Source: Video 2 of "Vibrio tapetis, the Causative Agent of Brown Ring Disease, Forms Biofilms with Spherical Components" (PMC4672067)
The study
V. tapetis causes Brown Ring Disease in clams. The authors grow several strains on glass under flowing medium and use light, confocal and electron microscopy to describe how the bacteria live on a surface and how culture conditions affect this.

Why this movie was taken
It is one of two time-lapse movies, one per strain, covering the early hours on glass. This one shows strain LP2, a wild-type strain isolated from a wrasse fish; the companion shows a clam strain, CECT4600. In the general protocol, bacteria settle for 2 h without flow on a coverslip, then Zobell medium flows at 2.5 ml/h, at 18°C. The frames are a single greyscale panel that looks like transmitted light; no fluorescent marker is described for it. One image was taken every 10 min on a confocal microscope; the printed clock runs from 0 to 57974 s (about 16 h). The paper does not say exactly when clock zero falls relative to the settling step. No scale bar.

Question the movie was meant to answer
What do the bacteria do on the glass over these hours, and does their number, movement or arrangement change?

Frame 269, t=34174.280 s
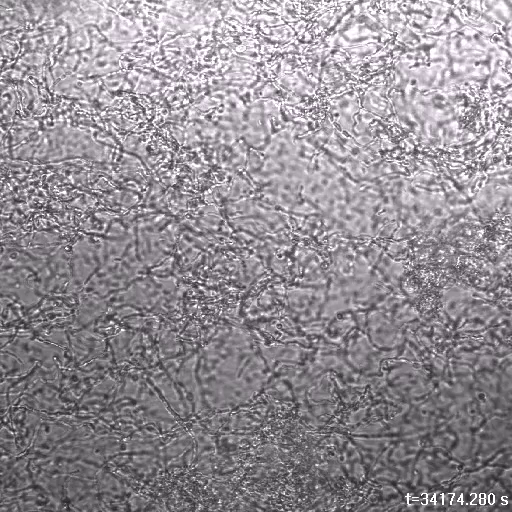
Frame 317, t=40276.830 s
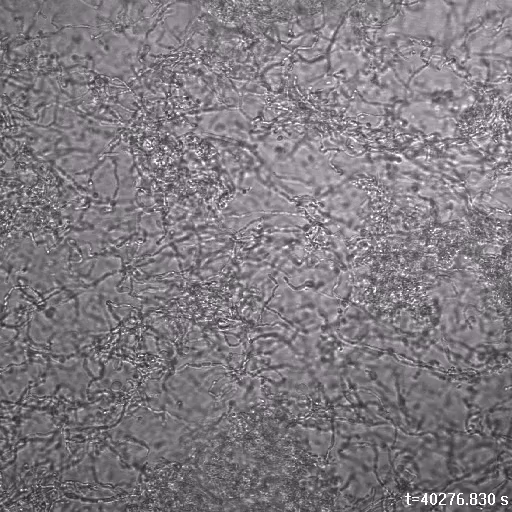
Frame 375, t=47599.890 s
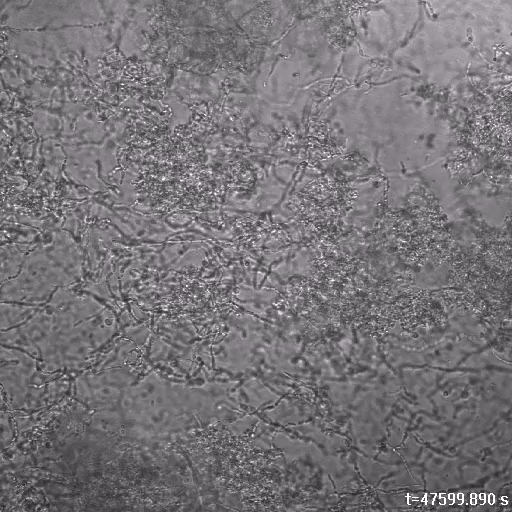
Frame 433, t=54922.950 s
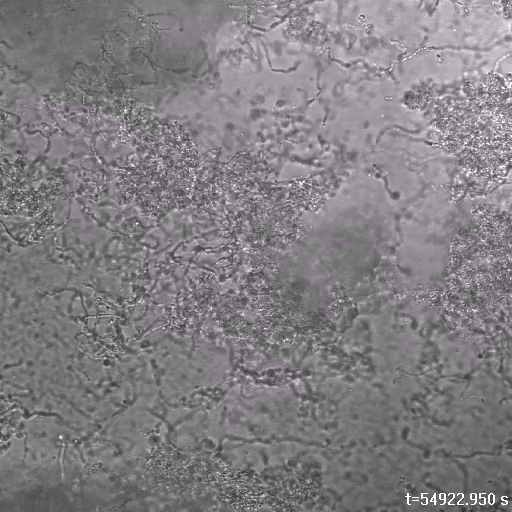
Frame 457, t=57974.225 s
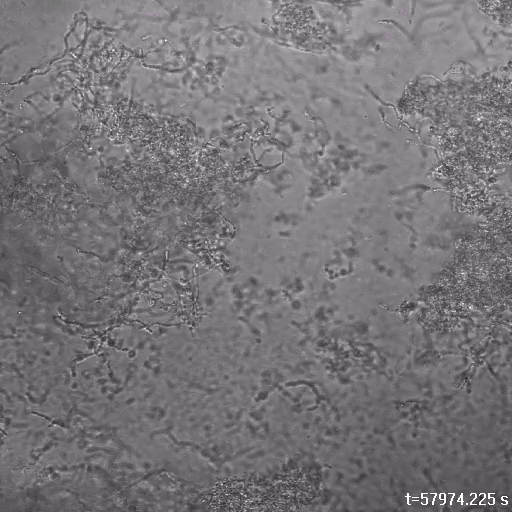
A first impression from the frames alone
Lifted cell masses creep slowly in one shared direction before they vanish, while an anchored neighbour stays put. Seen: the blurred dark core of the lower mass moves steadily leftward across about a third of the field between about 42,700 and 51,300 s. The upper-edge shadow also extends and shifts leftward by 54,900 s. The lobe's shadow shifts a little the same way between about 54,300 and 56,100 s, and the last new shadow appears on the left of the central mass. The right-edge mass keeps its place, so stage drift is not the cause. Inference: LP2 clumps that lose basal grip stay tethered and creep or roll viscoelastically under flow for hours before abrupt release. Established: flow-driven creeping and rolling is described for other biofilms; the background does not mention it here. The notes treated these as separate liftings, not one directional process.

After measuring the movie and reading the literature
Loosened biofilm masses shift one way before vanishing
In one movie of a fish-associated Vibrio strain, the blurred shadows of three of three lifted biofilm masses shifted the same way for hours before leaving the view or vanishing, while a neighbouring mass stayed put; the cells below clearly moved in two of the three.

The causal tests, flow direction, flow reversal and z-stacks, cannot be run on this file. What follows is one field of one experiment.

In the last third of the movie the LP2 film breaks into thick masses separated by nearly bare glass. The first reader saw the blurred, apparently lifted masses shift one way while a sharp right-edge mass stayed. This holds. The file has 96 real images, 610 s apart. The stage jumps left several times, but only 16 px in total. After correction, shadows move left in three of three masses: lower about 200 px, upper about 137, lobe 64-110 depending on the row measured. The right-edge mass changes by about 4 px. A displacement map shows no such movement before image 66 and then a leftward excess, with a minority of windows moving down or right. An artificial shift is recovered.

Two corrections matter. The lower mass exits through the border, so its release is not seen. And cells clearly move in only two of three: texture shifts 6-8 px per image in the lower core and 2-3 in the lobe, always slower than the shadow, and hardly at all beneath the upper shadow. There, the mass may slide overhead or the lifting may simply spread.

Do masses speed up before loss? The trailing edges do in two of two masses lost inside the field. The lobe core agrees; the upper core does not once the last three images are removed, and independent matching of the lobe is weaker. I treat this as suggestive.

The best explanation is flow-driven sliding and stretching after loss of grip at the base, about 65%. Leftward flow is inferred, partly from a few uncounted loose chains. Bulk viscoelastic creep seems unlikely: the stated flow and channel imply about 1 mPa of shear by my estimate, which with a viscosity taken from modelling is some four orders too weak. LP2's viscosity was not measured. Rolling is not visible.

The companion CECT4600 movie shows no movement, but also no lifted masses; it controls the method only.

The paper reports detachment of large LP2 parts from 13 h, and nothing on slow movement beforehand in text or Figures 1-4 and 6. The nearest work I opened is Candida film losing its base before being carried off by gentle flow; rolling bacterial clumps are known in Staphylococcus. What remains new is this gradual, one-way movement in V. tapetis LP2 beside an anchored neighbour: a new case of a known kind.

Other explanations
1. A lifting or peeling front spreading downstream with little movement of material: about 22% as sole cause. For: shadows outrun texture in 3 of 3; upper texture hardly moves. Against: texture moves in 2 of 3 masses, with mirror-shift correlation near zero in the lower core. For the upper mass alone it is as likely as sliding.
2. New masses growing in successive places: about 6%. For: 10 min gaps; the left shadow after image 92 could be a new lift (a check could not link it). Against: continuous tracks, shadow matches mostly 0.6-0.9, cleared glass behind.
3. Stage or focus drift: under 2%. Steps exist, but total -16 px and are shared by all regions.
4. Active migration or growth pressure: about 5%. Against: mostly one direction, not radial. The paper saw no surface motility in CECT4600 and calls LP2 similar.
5. Bubbles or pump pulses: could cause a final loss, not hours of steady movement; not testable at 10 min.

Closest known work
Nearest opened: PMC2647545 (passages read). Candida albicans biofilm loses adhesion early, keeps minimal contacts, then is displaced downstream whole under gentle flow (0.016 dyn/cm2). Same: base fails first at very low shear. Differs: fungus, whole film, photographed at millimetre scale.
PMC6637047 (passages read): S. aureus clumps roll downstream and detach at 0.45-0.75 dyn/cm2. Same: flow moves clumps. Differs: species, higher shear.
PMC8352988 (passages read): simulated viscoelastic biofilm migrating in shear; no experiment on this.
PMC13669389 (passages read): P. aeruginosa sloughing model with experiment; simulated release takes milliseconds.
PMC11735801 (passages read): Bacillus leaning pillars and streamers, daily images.
Not opened: PMC1082509 (Rupp 2005, S. aureus rolling migration; unavailable; title only); PMC10933735 (gels accelerating to failure, abstract); PMC6313714 (V. tapetis transcriptomics, abstract).
Left as new: gradual one-way movement before loss in V. tapetis LP2, with an anchored neighbour in the same field.

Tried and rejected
Chain orientation as flow marker: same axis in CECT4600. Linking the vanished lobe to the new left shadow: r 0.23 at zero shift, no clear jump. Single-pair fine-texture matching in dark cores: too noisy, replaced by ensemble correlation. Fixed-box dark-area centroids: mixed neighbouring masses. Search windows widened by hand for the last images in a check could have built in a speed-up; a uniform 40 px window gave the same result, but dropping the last images removed it for the upper core. Absolute speeds: no scale bar, estimates only.

